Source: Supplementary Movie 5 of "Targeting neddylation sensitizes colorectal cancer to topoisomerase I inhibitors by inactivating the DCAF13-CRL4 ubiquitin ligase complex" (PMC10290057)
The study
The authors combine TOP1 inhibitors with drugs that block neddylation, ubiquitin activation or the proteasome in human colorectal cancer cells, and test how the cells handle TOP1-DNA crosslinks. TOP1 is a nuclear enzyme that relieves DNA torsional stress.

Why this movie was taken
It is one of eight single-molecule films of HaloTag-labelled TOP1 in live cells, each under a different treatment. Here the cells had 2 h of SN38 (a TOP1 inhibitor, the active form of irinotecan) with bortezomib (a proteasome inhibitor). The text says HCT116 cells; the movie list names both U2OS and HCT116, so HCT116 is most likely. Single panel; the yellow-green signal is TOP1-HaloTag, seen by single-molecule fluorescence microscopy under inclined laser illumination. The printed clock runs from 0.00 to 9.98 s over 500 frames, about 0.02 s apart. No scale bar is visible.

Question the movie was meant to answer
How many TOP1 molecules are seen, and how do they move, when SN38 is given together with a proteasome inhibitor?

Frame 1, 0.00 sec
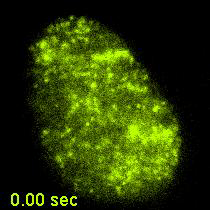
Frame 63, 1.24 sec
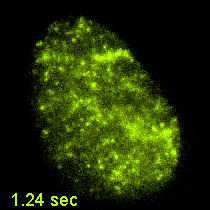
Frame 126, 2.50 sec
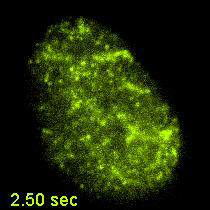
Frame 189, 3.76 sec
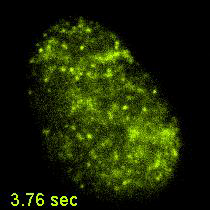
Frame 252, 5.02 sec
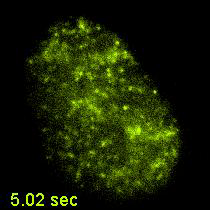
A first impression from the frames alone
Site occupancy is not memoryless: fast turnover coexists with a class of sites held for the whole film. My notes record that 50-62% of spots keep their place in each 1.25 s interval, yet about a quarter of the starting sites stay occupied for ten seconds. If all sites shared one loss rate, eight such intervals would leave only about 1-2%. So sites differ. Either TOP1 has at least two dwell classes, for example ordinary catalytic or DNA contacts alongside SN38-held complexes, or some sites are refilled repeatedly because they stay torsionally stressed or unusually accessible. The question asked how many molecules there are and how they move; this adds that the immobile class itself may be mixed. Caveats are that overlapping emitters in dense domains lengthen apparent occupancy, and noisy detection shortens it.

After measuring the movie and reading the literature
Do some TOP1 spots stick longer?
About half of the TOP1 spots keep their place from one second to the next and 18% of the starting places are occupied ten seconds later, but simulated immobile molecules lost at one steady rate, plus some brief visitors, give nearly the same picture once missed detections are counted, so this one cell gives no good evidence for a special long-held class.

The first reader saw that about half of TOP1 spots keep their place over each 1.25 s, yet about a quarter of starting sites are occupied after ten seconds, and inferred at least two dwell classes or refilled sites. The counts are right for this one cell. In 0.1 s averages mean step retention is 0.56 and 18% of 179 starting sites are occupied at the end, against 4% at displaced points; other settings span 10-27%. Only 12 of 179 sites stay occupied without a gap above 0.3 s. Long occupancy is commoner at isolated than crowded sites (45% against 25%), so the overlap refutation fails.

The inference does not follow. It treats each missing spot as gone for good, but dim spots are missed and found again. Simulated molecules with one 6 s lifetime, put through the same detector, gave step 0.64 and end occupancy 0.18, although 0.64^8 predicts 0.03 (19 runs). All five other films, DMSO included, exceed the same prediction, two of them only just above chance.

A pure single rate is not enough either. Against 19 runs, the film has lower step retention, more sites occupied in the last half second, slower late loss and slightly more return than every run, and more slowing than 17. Adding a few 0.25 s visitors to one 7.5 s class brings late occupancy, late loss, slowing and return inside the simulated range (11 runs). Step retention (0.56 against 0.58-0.63) and end occupancy (0.18 against 0.19-0.25) remain slightly lower in the film, so no extra long-held class is called for. Mobile molecules are already in the source paper.

The two-class case is weak, not dead. Equal 1.5 and 12 s classes slow too much; 75/25 of 4 and 30 s fits the slowing. Retention also differs by region, 44% in the upper half against 23% in the lower, which light or focus could cause. Significant slowing appeared in 2 of 5 other films, one being DMSO.

That the common loss is bleaching is inferred: site lifetimes in the five SN38 films rank with whole-nucleus fading, with overlapping intervals. One film cannot separate dye loss from unbinding, or a long stay from refilling.

Fig. 3c plots jump distances for this cell and reads them as trapping; no dwell times or bleaching correction were found. Two-class residence and its bleaching bias are described for other nuclear proteins. Verdict: real numbers, wrong null.

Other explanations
(1) Two immobile dwell classes, e.g. catalytic and SN38-held: about 12%. For: late slowing, and held sites isolated as well as crowded; isolated sites alone slow by 0.070, above 17 of 19 one-rate runs. Against: not needed once brief visitors are added; an equal 1.5/12 s mixture slows by 0.18-0.26 in 7 of 7 runs. Not excluded: 75/25 of 4 and 30 s, -0.01 to 0.12 in 7 runs. (2) Regional differences in light, depth or fading as part of the residue: upper half keeps 44% of sites, lower 23% (p = 0.004); 42, 32, 27% by thirds of local background fading (rho -0.20, p = 0.007). Against: upper half alone still slows (0.105, 0.038-0.174), and the fading link is absent in three other films. A regional one-rate model (11 s upper, 5.5 s lower, same visitors) fits about as well as the uniform one, slowing 0.014-0.132 in 5 runs, step still too high. (3) Refilling or blinking as main cause: about 5%. Return 41.2% at starting sites, 18.4% displaced; above 19 of 19 pure one-rate runs (maximum 41.1%) but within the one-rate-plus-visitors range (30.8-42.7%), which has no refilling. Percentages are judgements. (4) Overlapping emitters only: disfavoured by isolated sites; two dyes inside one spot are untested. (5) Two-exponential track fits (63% 0.36 s, 37% 2.64 s; three-exponential better still by 9 log units) favour mixed dwell, but one-rate simulations also bend because gaps cut tracks.

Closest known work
Nearest by experiment: PMC8373905 (passages opened), same group, TOP1-HaloTag with JF549 in U2OS, CPT with or without BTZ; immobilised TOP1 by jump distance, no dwell analysis in passages read. Nearest by claim: PMC5482060 (passages opened), nuclear receptors with two-exponential residence times after bleaching correction, with a warning on underestimated residence from bleaching. PMC3954550 (passages opened): glucocorticoid receptor, short and long bound fractions. PMC10576097 (passages opened): TOP1 chromatin binding; no live tracking matched. PMC8352589 (abstract only): remodellers, 4-7 s residence. No live-cell TOP1 dwell-class paper appeared in the open-paper searches. Left as new: only a site-occupancy measurement for TOP1, which does not need a second immobile class.

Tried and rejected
Track fits as proof of classes: rejected, since cutting of tracks bends one-rate survival. Crowding as the cause: rejected. Drift, repeats, saturation: rejected. Equal 1.5/12 s mixture: rejected by size of slowing. Pure one-rate nulls at 6 and 7.5 s: incomplete, see measurements against. Too many visitors (450 bound at 6 s, 250 at 0.25 s): step fell to 0.418, below the film. The 80-visitor number was not fitted; a number between would be expected to meet the step value but was not run. Simulation limits: static background, Gaussian noise, random positions, constant lifetimes, and spot counts that do not fall as in the film (179 to 129).

